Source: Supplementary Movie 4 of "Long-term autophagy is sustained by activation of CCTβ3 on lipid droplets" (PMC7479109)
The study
The authors ask where the phospholipid for autophagic membranes comes from when cells are starved for a long time, and whether CCTβ, an enzyme of phosphatidylcholine synthesis, matters. They use mouse embryo fibroblasts and U2OS, a human osteosarcoma line, including U2OS cells in which CCTβ was knocked out by CRISPR.

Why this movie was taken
It is one of two live recordings (Movies 4 and 5) of U2OS cells expressing GFP-LC3 (green), a marker of isolation membranes and autophagosomes. The text cites both for CCTβ-null cells; one may be a wild-type control, and it is not certain which genotype this file shows. The cells were probably in amino acid-free starvation medium (EBSS), likely for about 24 h as in the related experiments. Single panel, one green channel, fluorescence microscopy with a 63x lens. The methods give one image every 30 s for live imaging; the file has 60 frames. No clock or scale bar is visible in the frames supplied.

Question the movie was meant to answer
What do the GFP-LC3 structures look like in these cells, and how do they behave over time?

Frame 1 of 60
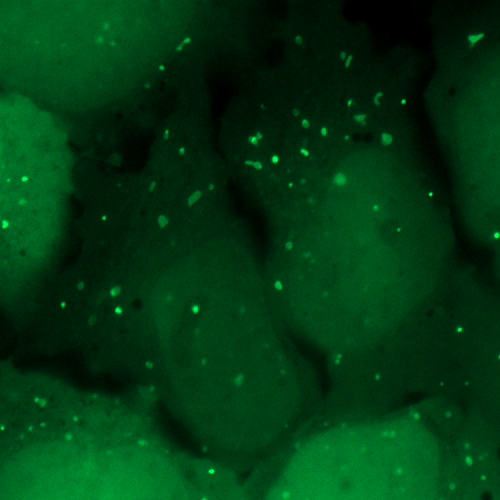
These U2OS cells are making or holding autophagic membranes, and GFP-LC3 shows where. Unconjugated LC3 is soluble, giving the haze that fills the cytoplasm and is stronger in the large oval nuclei. From other work, amino acid loss silences mTORC1 and activates ULK1; an isolation membrane then grows from an ER-associated site, LC3 is linked to its phosphatidylethanolamine, and the membrane closes around cargo and fuses with a lysosome, where acid quenches GFP. Growth needs phospholipid, mostly phosphatidylcholine, and CCTβ helps catalyse the rate-limiting step of its synthesis. The movie asks how these membranes look and behave in prolonged starvation; at 30 s per image, about half an hour would span several typical autophagosome lifetimes.

Most cells already carry LC3 structures, most densely in the cytoplasm beside the nucleus of the right-hand central cell. They range from compact dots to rods, a hook-shaped curve and irregular, lumpy bodies. The hook could be an open isolation membrane, and the lumps clustered or stalled ones, but one image cannot separate these, nor exclude LC3 aggregates. Spots over nuclei probably lie above or below them. Dark round holes near the structures may be vacuoles or lipid droplets. Neither genotype nor turnover can be judged yet.

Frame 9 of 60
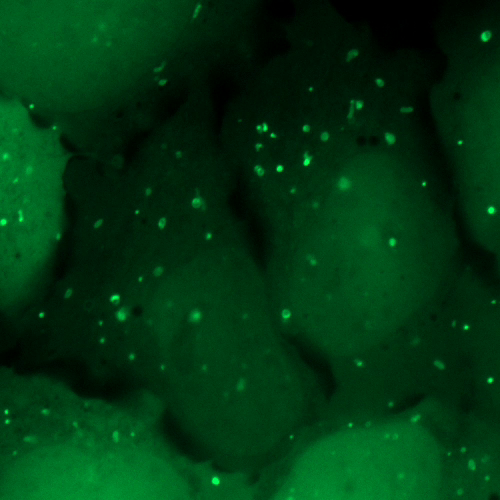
The autophagic membranes are deforming, rounding up and meeting one another within minutes, as flexible membranes would, which makes rigid LC3 aggregates an unlikely explanation for these bodies. In the left central cell, the broad rod above the nucleus widens into a patch and compacts to a round body within about a minute, while its total LC3 signal hardly changes. The same LC3 is therefore being rearranged: a flattened isolation membrane turning from face to edge, or bending into a cup, would do this, and curling lowers the energy cost of its highly curved rim. Its new short tail appears as a nearby rod disappears, and adds about that rod's signal, so it is probably this neighbour making contact.

Over the right central nucleus, several tiny LC3 dots gather and become one compact body within about two minutes. Its signal soon exceeds that of the dots together, so it is probably also recruiting LC3, as a growing isolation membrane would, although a change of depth could contribute. Beside that nucleus, another body lengthens, alternates between patch and rod, then becomes a ring with a bright cap. Part of the lumpy group nearby resolves into separate bodies. Rings do not prove membrane sealing, and lysosomal fusion cannot be identified without a lysosome marker.

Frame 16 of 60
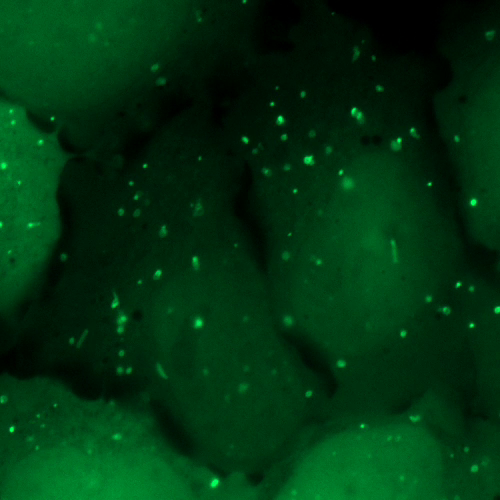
Some autophagic membranes now lengthen instead of rounding up, mostly by spreading LC3 they already carry. The compact LC3 body over the right central nucleus stretches in steps into a narrow rod within about 2.5 min, then holds that length. Its length more than doubles while its total signal stays roughly constant, so it dims because the same LC3 covers a longer membrane. A tubule drawn from the body along a microtubule fits this well; expansion fed by new lipid remains possible only if LC3 recruitment lagged behind. An end-on rod tipping sideways is also possible, though the thin cytoplasm over a nucleus leaves it little room. A dot beside the left central nucleus also becomes a rod, whereas a rod above that nucleus shortens to a bright-ended body, so elongation does not always last.

The two rimmed bodies followed earlier have different contacts but both fade to about half. In the left central cell, the touching tubule bends, shortens onto the round body and forms a lumpy complex, which then dims within about two minutes. Beside the right central nucleus, the ring parts from a dim companion, moves along the nuclear edge and fades as that companion brightens. Acid quenching after lysosomal fusion, LC3 removal by ATG4, transfer of membrane to a neighbour or drift out of focus could each explain the loss.

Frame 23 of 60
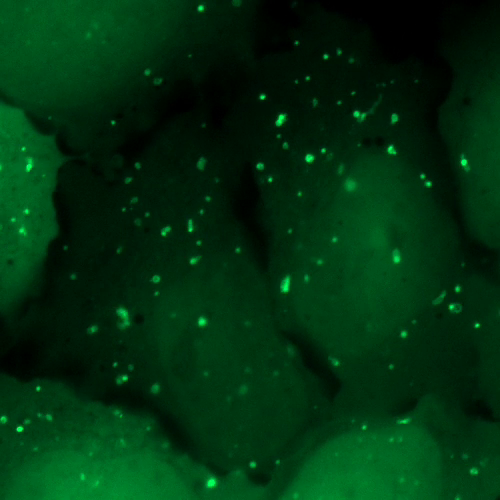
The autophagic membranes change shape reversibly, but several also gain LC3. Over the right central nucleus, the rod shortens and bulges within one image interval and becomes a bright-ended oval. Curling or retraction would concentrate its LC3, but its total signal also rises by about 60%, so LC3 is probably being added, unless the body has moved into better focus.

Beside that nucleus, two bodies join. The former ring's companion stretches, travels up the nuclear edge and meets the faded ring, which has brightened again; they form a beaded, partly hollow chain, then one compact body in about 30 s. That recovery argues against lasting acid quenching as the cause of the ring's fading. In the left central cell, two bodies beside a dark round compartment likewise become a curved, partly hollow mass.

Other membranes extend. Above the right nucleus, a lumpy LC3 body draws out a thin, curved tail, probably a tubule pulled by a motor or a moving neighbour. To that nucleus's lower right, a dim disc narrows into an outlined spindle, as a flattened membrane turning edge-on would, while its neighbour goes from rod to bright-capped ring. Across the two central cells, LC3 spots increase from about 75 to 90 and their combined signal by about a fifth. A few round bodies over the nuclei barely change.

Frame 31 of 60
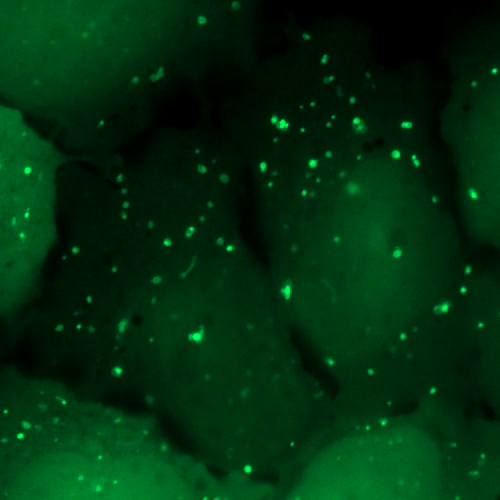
The cells are accumulating LC3-bearing membrane while its bodies keep switching between extended and compact forms. By now the two central cells hold nearly half as many LC3 spots again as at the start, with roughly 70% more signal in them, although the diffuse LC3 haze has dimmed. Formation is therefore probably outpacing clearance, though some bodies may have come into focus.

The clearest gain is over the left central nucleus. Below the round body, a faint spot appears and brightens several-fold over about 2.5 min, as LC3 recruitment to a young isolation membrane would; arrival from another depth is possible. The two then join within one image interval into a lumpy, spurred complex whose signal is at least their sum.

Above the right central nucleus, the lumpy body's thin tail shortens and disappears within about two minutes, which favours a retracting tubule, though a curling or turning sheet would also fit. The oval over that nucleus rounds up, while the large rod beside it draws out a taper, compacts and grows short projections again. To its lower right, the former spindle opens into a dim disc and touches a brighter body; their light overlaps, but this could be tethering. Each central cell also shows a new thin, curved LC3 filament with no large body attached, the right-hand one lasting over a minute. These are probably free tubules or edge-on sheets.

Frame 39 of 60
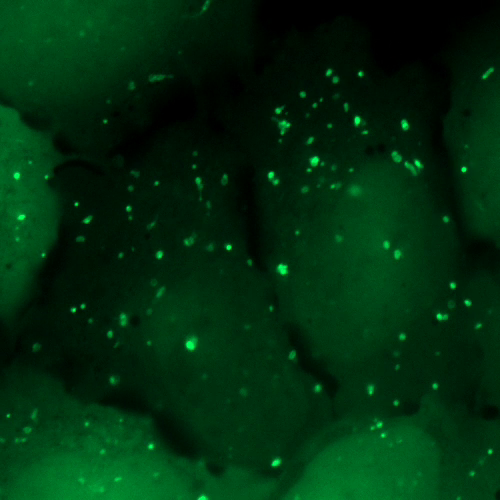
Some contacts between these LC3 membranes are transient and others last. To the lower right of the right central nucleus, the contacting disc and body spread into a beaded chain, open into a large loop, then collapse within about two minutes, ending as a tight pair with a dim ring nearby. A flattened membrane opening and curling, or tethered vesicles rearranging, could do this. Over the left central nucleus, by contrast, the joined complex draws in its spur within one image interval and becomes a single rounded body with nearly all its LC3 signal, as fusion or very tight packing would give.

A new LC3 body probably forms over the right nucleus. Next to the oval, a barely detectable spot brightens over about 2.5 min into a second body holding roughly 70% of the oval's signal. The oval's own signal stays steady, so budding from it is unlikely; LC3 recruitment to a new isolation membrane fits best, with arrival from another depth as the alternative.

Along that nucleus's edge, another body slides until it lies hollow and elongated beside a neighbour. Shape changes remain reversible: the left central cell's filament lengthens and then shortens into a spindle, the large rod compacts within about 30 s, and the right-hand filament disappears. The earlier rise in LC3 bodies now levels off, so formation and loss are nearer balance.

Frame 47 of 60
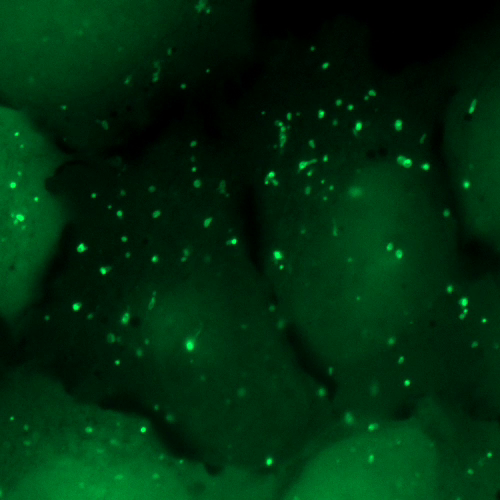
A new autophagic membrane probably begins to form in the upper left cell. Near its lower margin, a tiny LC3 dot appears where none was visible and brightens steadily, roughly fourfold within about 1.5 min. LC3 recruitment to a nascent isolation membrane would explain this, although a body rising into focus could begin in the same way.

Existing LC3 membranes probably switch between compact and thread-like forms, so the "free" filaments described earlier may be one phase of an ordinary body. At the right central nucleus's outer edge, a compact body becomes a short rod, then a thin, curved filament, then a small oval again, one step per image interval. That is too fast to need membrane synthesis, though replacement by a passing tubule is possible. Over the same nucleus, a dim disc narrows to a spindle, then to a thread with a swollen end, as a flattened membrane turning edge-on or curling would.

The second body beside the oval persists, and stretches and rounds independently, so it is probably a separate membrane. Above the nucleus, the hollow body forms a chain with its neighbours, then leaves a tight pair and one separate dot: contact and rearrangement, without demonstrated fusion. One lumpy body there keeps a tapered arm for about two minutes, and the left central complex grows a thin curved tail. Overall LC3 abundance changes little.

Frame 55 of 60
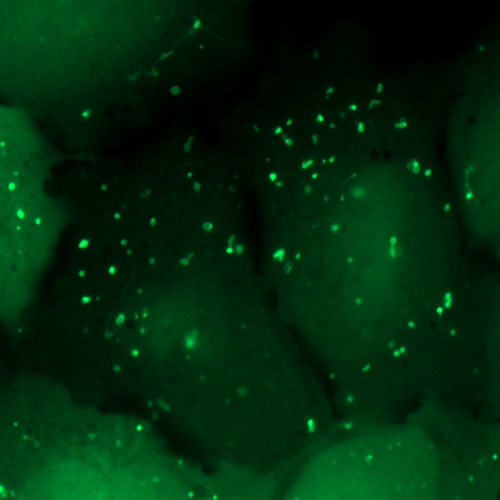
The young LC3 membrane in the upper left cell stops gaining LC3 and changes shape. Its signal more than doubles to a plateau about four minutes after it was first seen; it then broadens from a bright dot into a dim disc with its total unchanged. An isolation membrane that has taken up its LC3 and spreads or turns its face would do this; rising into focus is a weaker explanation, because the signal holds as the body broadens.

In the same cell, two irregular bodies repeatedly link and separate. A thin bridge forms between them and is lost within about a minute; later a long, beaded strand forms, breaks and forms again, now reaching a bright node that has arrived with its own radiating threads. The whole line is more than twice the longest thread seen before, but it joins several bodies, so it is probably tubules end to end, drawn from existing membrane along microtubules. In the upper right cell, a rod moves beside a round body and thins into a thread ending on it.

The two bodies over the right central nucleus turn around each other and meet within about two minutes. They stay joined for at least two more with their combined signal retained, but keep two lobes, so they may be tethered or only partly fused. Bodies at that nucleus's outer edge gather into a tall, partly hollow cluster. The left central complex loses its tail and broadens, while an elongated body in the same cell rounds into a ring. Completed turnover remains undemonstrated.

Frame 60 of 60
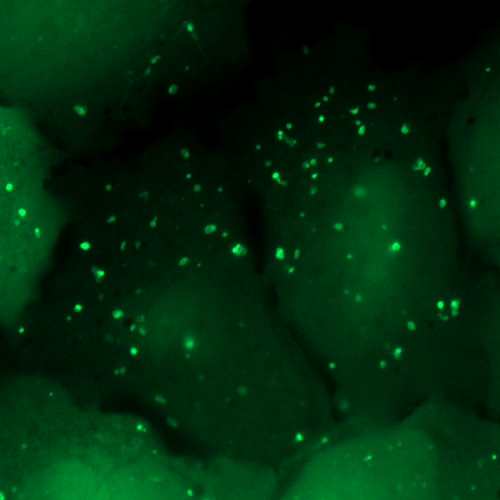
The LC3 membranes end the movie still converting between threads and compact bodies, and several neighbours become one. In the upper right cell, the thread collapses onto the round body at its end within one image interval, giving a compact body with most of their joint signal, which then falls by about a third over the next minute. Merger followed by acid quenching would look like this, but so would LC3 release or a change of depth. In the upper left cell, the strand parts from the bright node within 30 s, leaving a tailed node and bodies still linked by a thin neck. The new membrane there bends briefly into a crescent, then reopens to a disc with its LC3 signal unchanged, as a flexible, cup-forming isolation membrane could.

Over the right central nucleus, the two joined lobes become one bright, round body within about 90 s and keep their combined LC3 signal, so neither large partner has simply left; only a small dot is drawn away on a thread. Fusion is now favoured, although close packing or overlap in depth could look the same. Two bodies in the left central cell likewise meet, stretch out and form one tapered body with nearly all their signal. By contrast, the cluster at the right nucleus's outer edge separates again, so contact does not commit membranes to merge.

LC3 bodies carry roughly half as much signal again as at the start, only slightly below the mid-movie plateau. Without a lysosome marker or known genotype, neither blocked closure nor CCTβ's role can be inferred.

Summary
In starved cells, isolation membranes grow by lipid supply, carry LC3 linked to their lipid, close around cargo and fuse with lysosomes (known from other work). Times assume 30 s per frame. At the start, these U2OS cells already hold many LC3 dots, rods and lumpy bodies. By about 4 min, rods round into bodies and rings, and tiny dots over the right central nucleus gather into one body; by 7.5 min it has drawn out into a rod with its total LC3 roughly unchanged, then it shortens and gains LC3. LC3 spots accumulate over the first 15 min: in the two central cells they rise by nearly half, and their signal by roughly 70%, then level off. Some bodies entering focus may contribute, but one body over the left nucleus stays steady during much of the rise. Tails and filaments appear and retract throughout. From about 21 min, a new dot in the upper left cell gains LC3 for four minutes, then spreads to a disc and briefly bends into a crescent. Near 27 min, a chain of tubules and bodies links across that cell and breaks. At the end, two bodies over the right nucleus become one with their combined signal. Many shape changes take 30–120 s, so they probably redistribute existing membrane through bending, pulling or turning rather than new phospholipid synthesis. No net clearance is visible.

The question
The movie answers the descriptive question partly. GFP-LC3 marks compact dots, rods, rings, discs, tailed bodies, filaments and clusters, which move and often change form reversibly (frames 1, 9, 16, 31, 47 and 55). Some contacts are temporary (frames 31–39 and 55–60); others end in one body holding the joint LC3 signal (frames 29–35 and 55–60), the better candidates for fusion. Homotypic fusion is documented for early ATG16L1 precursors (PMC3171170), so merging alone does not mark a defect. New bodies still appear and gain LC3, so formation is not abolished. Such shapes could belong to isolation membranes that fail to expand or close, as a shortage of phosphatidylcholine might cause, but that is a guess; turning sheets, tethered vesicles or LC3-positive tubules also fit. The companion Movie 5 shows tubules and rings too, with larger bodies and no comparable rise in number, but its genotype is equally uncertain, so it is not a control. Without a known genotype, closure assay or lysosome marker, the movie cannot show CCTβ's role or arrested turnover.

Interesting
1. Three LC3 bodies appear from almost nothing and gain LC3 over 2.5–4 min (left central nucleus, frames 24–29; right central nucleus, frames 34–39; upper left cell, frames 44–52). They are probably new isolation membranes; arrival from another depth is the alternative. Volumetric imaging with ATG16L1 or WIPI2 would test this.

2. LC3 membranes extend thin tubules and retract them (frames 9–13 and 47–60). They may be pulled along microtubules, or resemble the KIF5B-driven tubules of lysosome reformation (PMC6697732). Extension and retraction are fairly certain; mechanism and identity are not. Tubulin and LAMP1 markers, plus nocodazole, would test this.

3. An LC3 body over the left central nucleus appears to last the whole half hour (frames 1, 16, 31, 47 and 60). It doubles its signal when a neighbour joins around frame 30, then loses about a third. It could be a stalled autophagosome or one renewed by fusion. Persistence at this site is likely; an unchanged single membrane is not. Photoactivatable LC3, a closure assay and a lysosome marker would distinguish these.

4. A dark round compartment left of that nucleus persists, with LC3 bodies repeatedly nearby. They lie closer to it than to roughly 80% of random cytoplasmic points, a modest bias for a single compartment. If it is a lipid droplet, it could supply lipid locally; a vacuole or chance proximity is possible. My confidence is low. A neutral-lipid dye, more compartments and correlative electron microscopy would test this.

